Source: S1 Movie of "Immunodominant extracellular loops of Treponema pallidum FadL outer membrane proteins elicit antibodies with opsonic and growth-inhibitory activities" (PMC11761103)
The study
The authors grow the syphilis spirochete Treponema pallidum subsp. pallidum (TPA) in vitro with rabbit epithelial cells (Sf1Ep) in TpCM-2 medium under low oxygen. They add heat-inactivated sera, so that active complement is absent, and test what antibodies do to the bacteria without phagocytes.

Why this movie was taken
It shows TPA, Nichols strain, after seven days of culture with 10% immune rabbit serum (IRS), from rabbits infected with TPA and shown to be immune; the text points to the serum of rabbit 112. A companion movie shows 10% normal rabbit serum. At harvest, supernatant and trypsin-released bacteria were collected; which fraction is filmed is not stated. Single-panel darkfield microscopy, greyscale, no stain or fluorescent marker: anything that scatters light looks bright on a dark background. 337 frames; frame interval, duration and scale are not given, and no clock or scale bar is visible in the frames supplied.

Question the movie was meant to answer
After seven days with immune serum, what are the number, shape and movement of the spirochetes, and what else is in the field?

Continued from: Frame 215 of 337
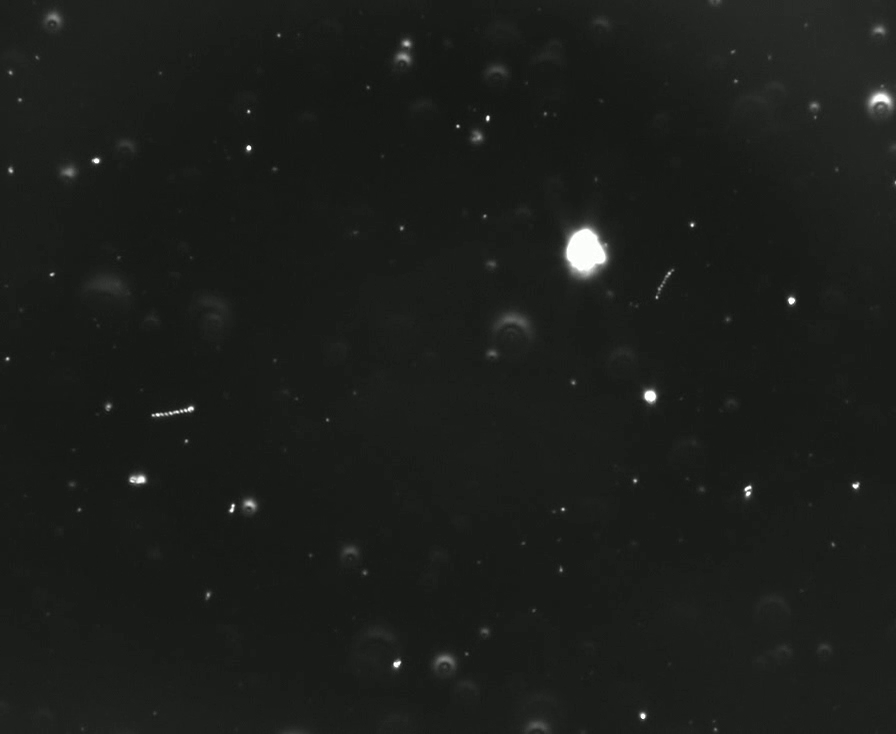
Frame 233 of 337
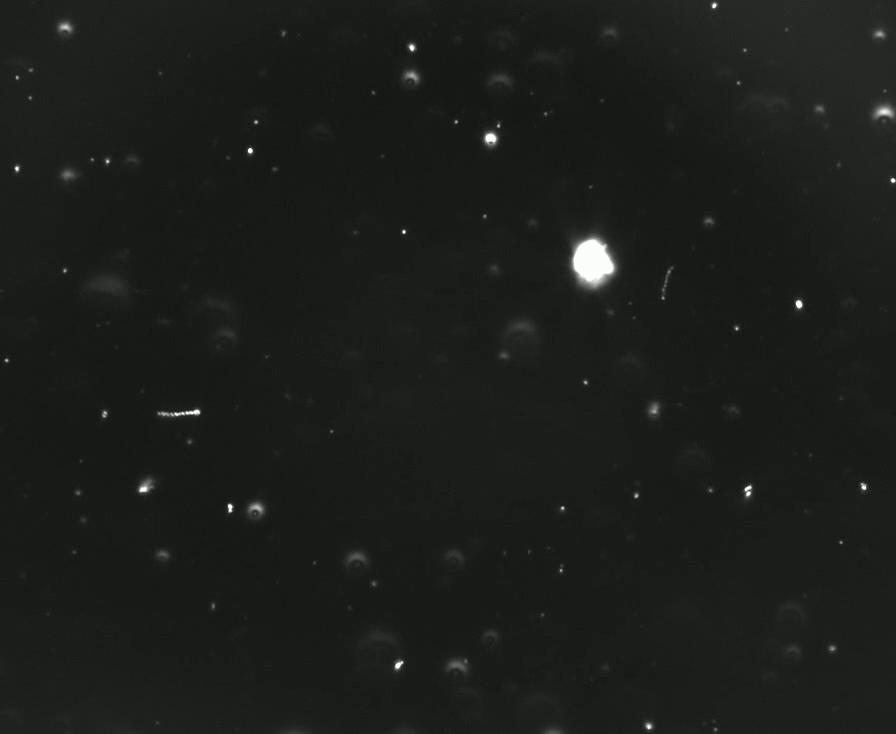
The two treponemes still move like passive rods. The nearer cell steepens by about 15 degrees: its lower end swings sideways with the drift by roughly a fifth of a body length while its upper end moves slightly the other way, so it turns about a point in its upper half and its centre hardly moves. The turn runs through most of the interval. A free rod rotating by Brownian motion, with slow flow, is enough to explain it. The small flank particle is not visible now, probably hidden in front of or behind the body.

The farther cell flattens early until almost horizontal, then changes little in angle. It also slides about an eighth of its length along its axis, now in the opposite direction to last time and with the main drift; the speck just below it moves the same way, though less far. This reversal fits changing local flow and diffusion better than directed swimming.

The nearer cell's beads dim while the farther cell's leading end brightens. Drifting particles also brighten and fade, so focus or orientation probably explains this. Both cells keep their length and helical form.

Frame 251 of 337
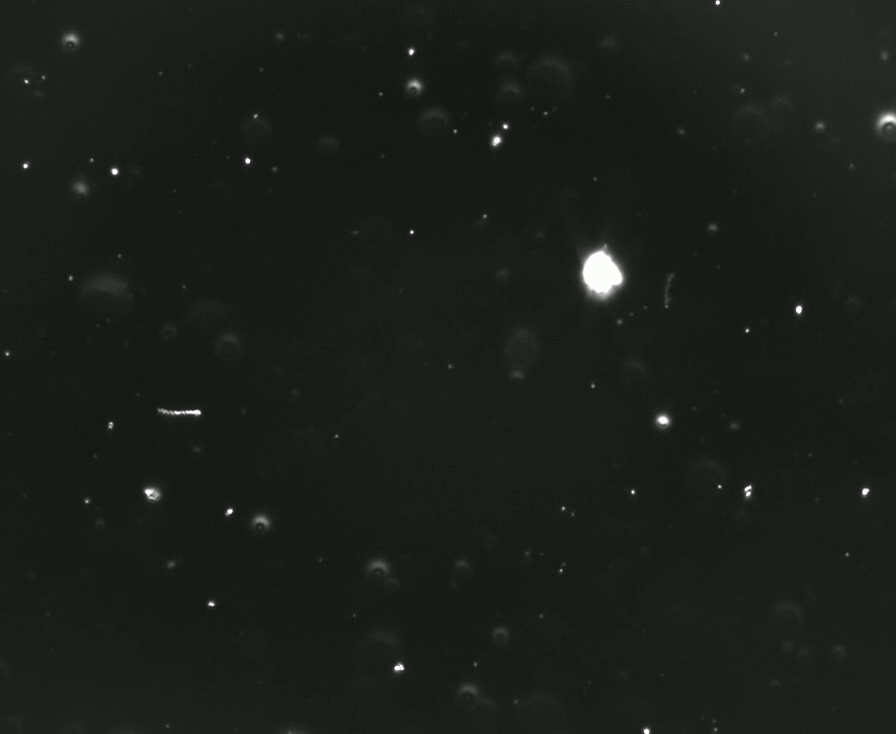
The nearer treponeme rocks while drifting downstream. It steepens by several degrees at the start, tips back, steepens again and then partly returns, ending only slightly steeper. Throughout, the cell moves gradually downward by roughly a quarter of its length, about half as far as the large body. Slow flow explains the translation, and the repeated reversals fit Brownian rotation.

The farther treponeme's centre almost stops, but the cell keeps turning: the end away from the large body rises by about a tenth of a length and carries the cell through horizontal by a few degrees. The small speck below drifts on and fades out of focus, so it has probably moved to a different depth. A short pause in drift lies within what diffusion allows and does not show attachment.

The nearer cell stays faint, with a hooked upper tip, and the farther cell's beads look more merged. Slight defocus or rotation of the wave could do this, so it is not evidence of membrane damage. Both cells keep their length, and neither swims away.

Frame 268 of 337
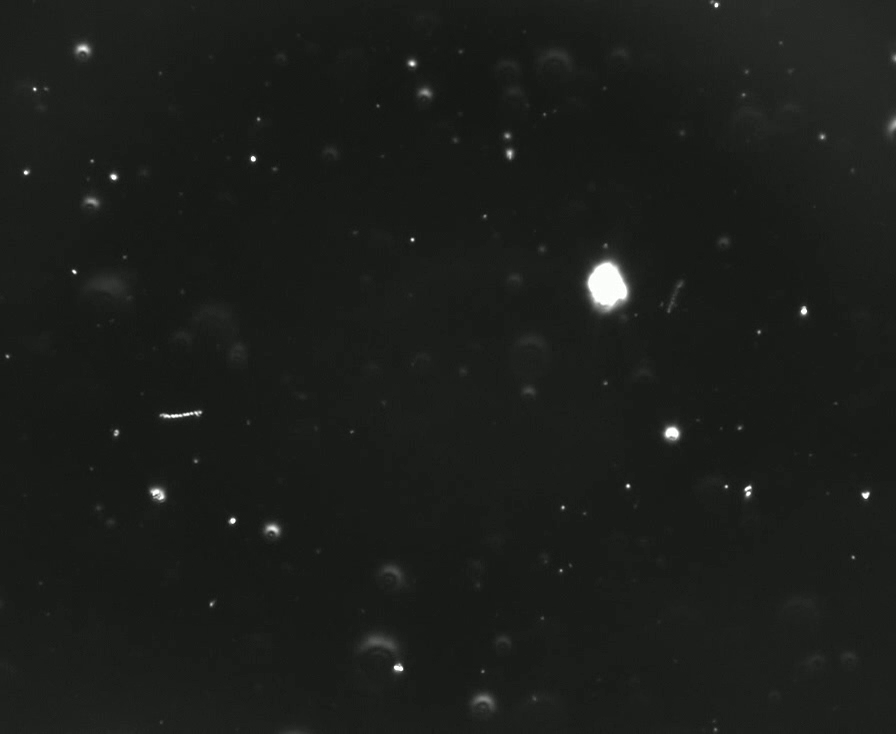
The nearer treponeme still moves as a passive rod. For most of the interval it changes angle little while drifting slightly downstream, touching its steepest angle of the movie so far, almost upright; then near the end it tips more than ten degrees shallower in a few frames. Its upper end swings with the drift while its lower end shifts much less. A turn of this size is within its Brownian rocking, and no run follows. Its hooked tip also straightens, so that bend was reversible. The small flank particle is visible again at its usual distance from the lower end, now on the side away from the large body, so the cell seems to have rolled back, slowly and without the steady turning that flagella would drive.

The farther treponeme keeps the end facing the large body nearly fixed while its opposite end gradually drops, turning the cell back through horizontal by several degrees. The speck below it drifts farther. Its merged beads separate again, favouring focus or wave orientation over lasting damage. Preserved helical architecture still does not establish viability.

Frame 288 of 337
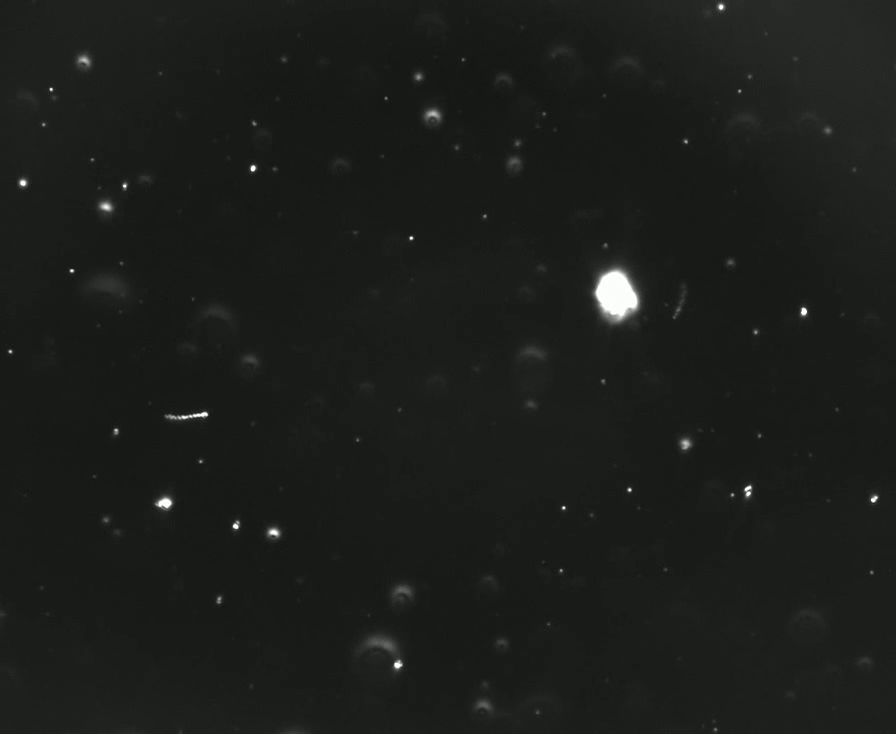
The nearer treponeme keeps its new, shallower angle through the first half, then steepens by several degrees as its lower end swings with the drift and its upper end moves less. The whole cell shifts downstream about half as far as the large body, as a free rod in slower fluid would. Late in the interval its upper half blurs and dims while its lower tip stays sharper, and the body looks bowed. The upper end has probably tilted out of the focal plane; a drifting particle below it fades too, so focus or orientation is likelier than loss of cell contents. The small particle stays on its flank for nearly all of the interval.

The farther treponeme slides by about an eighth of its length along its axis, with the main drift, and the speck below travels a similar distance. Shared local flow therefore explains the slide better than swimming. Both cells stay slender and unfragmented, and neither makes a run of its own.

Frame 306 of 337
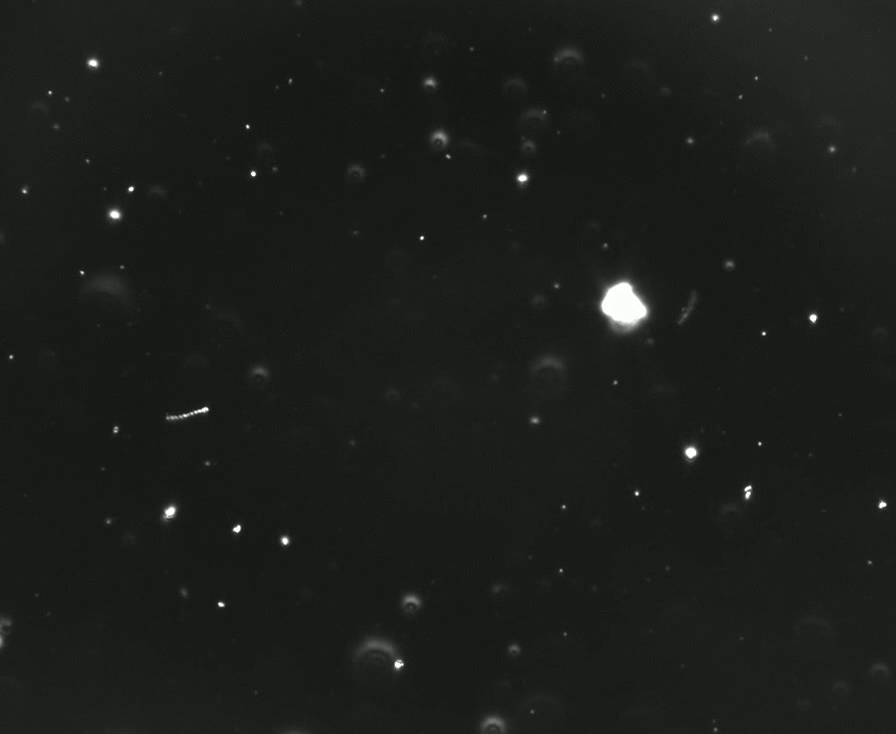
The farther treponeme turns partly against the flow. The end facing the large body rises by about a tenth of the cell's length while its opposite end sinks slightly, tilting it by more than ten degrees by mid-interval before it eases back slightly. Nearby free particles keep moving downstream, so steady drag does not explain this; Brownian rotation of a free rod does, and there is no run. Its bow lessens and its beads separate again.

The nearer treponeme's upper end swings with the drift, making it about ten degrees shallower, mostly in the first half. It then nearly holds that angle and drifts downstream.

This cell stays faint, most of all in its upper half, while the particle below it brightens again, weakening my earlier idea of a shared focus change. The cell has probably tilted or moved in depth; its full length and persistent lower beads argue against gross disintegration, not subtle damage. A free speck now lies close to the same flank region, so the small bound particle can no longer be followed with confidence.

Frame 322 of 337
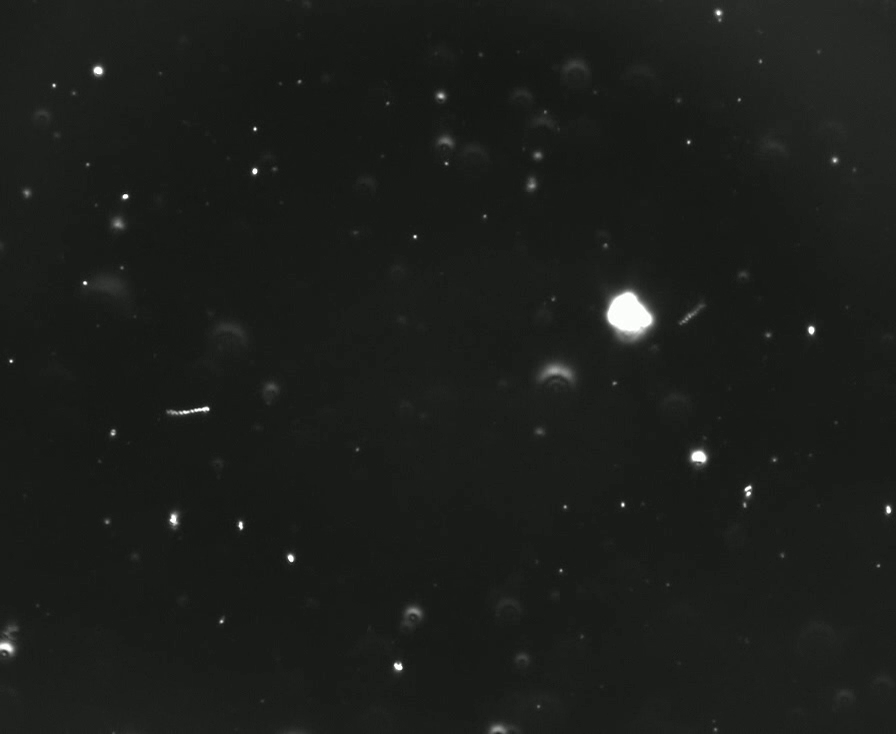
The nearer treponeme makes one of its largest turns so far. Its upper end swings steadily with the drift around a nearly fixed lower end, and the cell becomes roughly 25 degrees shallower. Flow and Brownian rotation can account for this without flagellar thrust; the large body is now within about a body length of the cell and may disturb the local flow. As the cell turns, its bow straightens and its beads sharpen into a regular row. This supports the view that the earlier fading came from tilt or depth, not loss of cell contents.

The farther treponeme flattens by several degrees, mostly around mid-interval, as its outer end rises about a seventh of a body length and the end facing the large body stays put. That end rose last time, so the cell has shifted in two steps against the main drift. The motion is across its long axis, unlike a swimming run; Brownian jostling or local flow probably contributes. Both helical bodies remain intact.

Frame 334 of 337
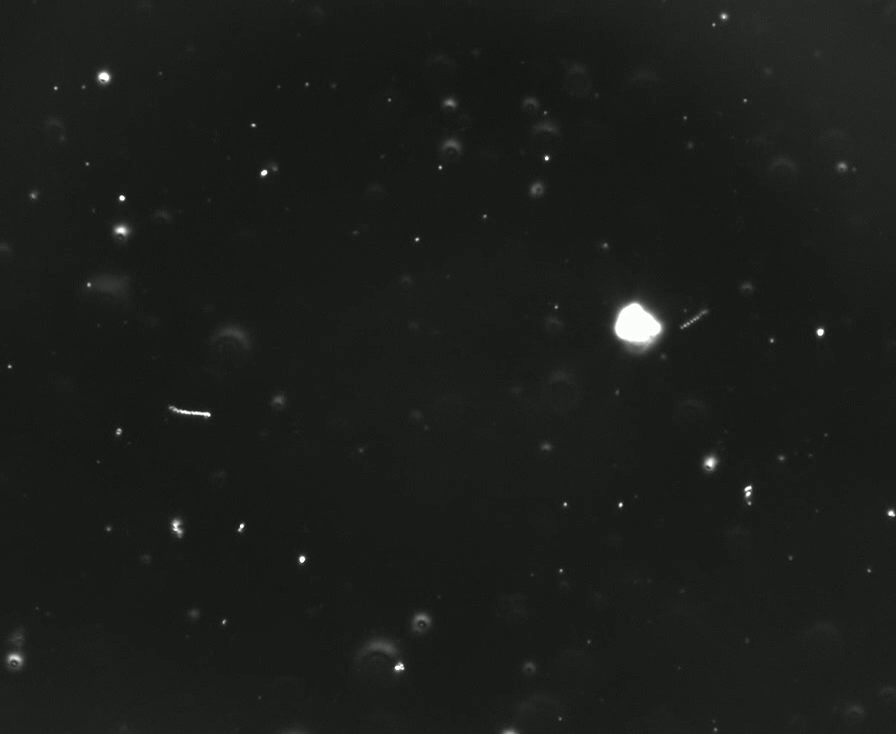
The farther treponeme turns as a rod pivoting near its middle: the end facing the large body drops with the drift while the outer end keeps rising, rotating the cell by roughly 15 degrees through horizontal. Opposite movements of the two ends about the centre are just what free Brownian rotation gives, and no contact is needed. Its outer tip curves and its beads partly merge, probably from wave orientation or focus.

The nearer treponeme steepens by up to ten degrees by mid-interval, then quickly swings back, ending slightly shallower. It drifts downstream less than half as far as the large body. This reversal favours Brownian jostling over steady drag. Its regular beads are clear.

Near the movie's end, two intact helical cells remain, with no sustained swimming and no repeated flexing seen. Their scarcity is compatible with antibody-limited growth, but normal serum must test that, and neither viability nor membrane integrity is settled.

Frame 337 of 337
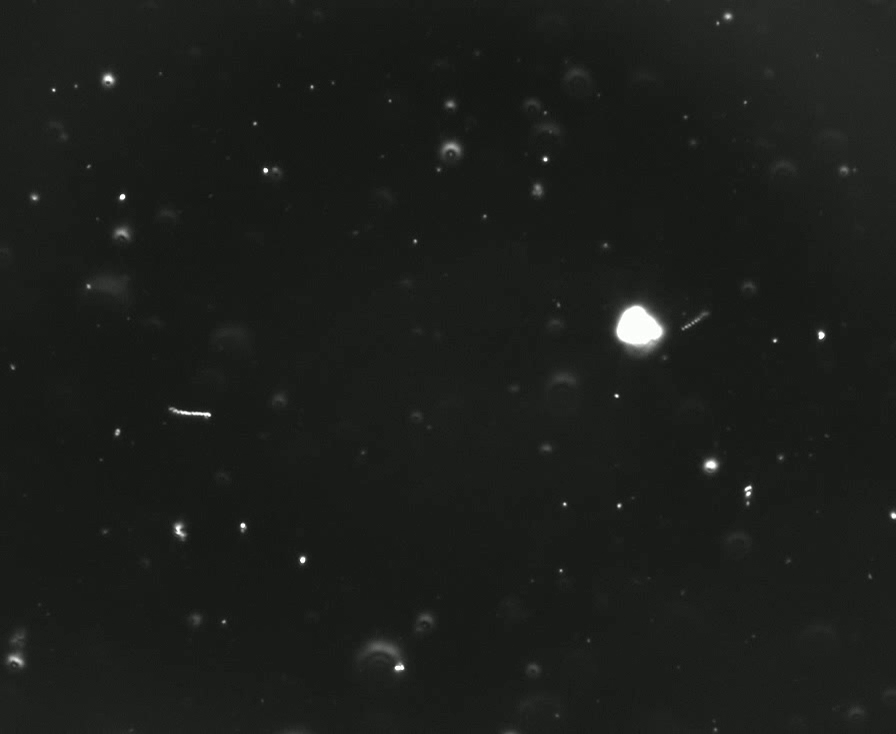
Neither treponeme visibly changes its behaviour over these last three frames. The farther cell keeps its position, tilt and slightly curved outer tip. The nearer cell keeps its angle and regular bead row, and at most shifts very slightly downstream, in the same direction as the large body. With no frame interval given, this short pause alone cannot show that the flagellar motors have stopped.

The movie ends with two slender, helical, unclumped cells that have drifted and rocked like passive rods, never made a sustained run and never shown a wave travelling along the body. Antibody without active complement or phagocytes has therefore not collapsed these two cell bodies, but it leaves them without visible motility. Few spirochetes among much debris would fit antibody-limited growth or attachment, but one field from an unspecified harvest fraction is not a count, so the normal-serum cultures must test that. Darkfield leaves their viability and outer-membrane integrity open.

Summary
*T. pallidum* keeps its wave through its cell body and periplasmic flagella, whose rotation should roll and flex it. After seven days with immune serum lacking active complement, two treponemes remain slender, beaded and unclumped from frame 1 to frame 337. Neither makes a run, and neither flexes repeatedly: the beads keep their places along each body.

The nearer cell drifts downstream by 2.3 body lengths, about a third as far as the large body. It rocks both ways, shallow near frame 127, steepest near 259 and shallow again by 337. The farther cell moves 1.1 body lengths and turns in one overall sense: steep at frame 1, almost horizontal by 233, and past horizontal by 337.

Both look unattached. They jiggle far more than the fixed specks, drift within the range of small free particles, and their turning grows with time as Brownian rotation does, more slowly in the longer cell.

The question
Largely. Only two treponemes are identifiable here. The companion normal-serum field holds at least a dozen, several bending sharply and back within a few frames, which neither cell here does. The immune-serum cells are therefore few, normal in outline and probably non-motile, if the two movies share a frame rate, as the similar jitter of small specks suggests. In earlier culture work about 90% of treponemes adhere to Sf1Ep cells and motility stays vigorous (PMC6020297), so fewer, still cells suggest harm. Free particles, some fixed specks and one large bright body make up the rest. One field per serum is not a count, and shape does not show viability or membrane integrity; in other work, immune serum over seven days inhibited growth and let a membrane-impermeant dye into treponemes (PMC12808356).

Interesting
A tiny particle stays on the nearer cell's flank, about a quarter of the way from its lower end, on one side in frames 1–107, on the other around 176–212, and back by 251–286. It could be a membrane bleb or bound debris, and its side changes suggest slow passive rolling. I am fairly sure it moves with the cell, unsure what it is; membrane dye and electron microscopy would test it.

The farther treponeme is roughly a quarter longer than the nearer one throughout. It could be closer to division, or cells may simply vary, as is known in culture (PMC6020297). Length distributions and DNA staining in both sera would test it.

The large body is about as wide as the nearer treponeme is long, perhaps small for an intact Sf1Ep cell, and closes to within two-thirds of a body length of that cell without visible contact. It may be a cell fragment, and may disturb local flow during the late turn. Confidence is low; host membrane and DNA stains, and inert rods as controls, would help.

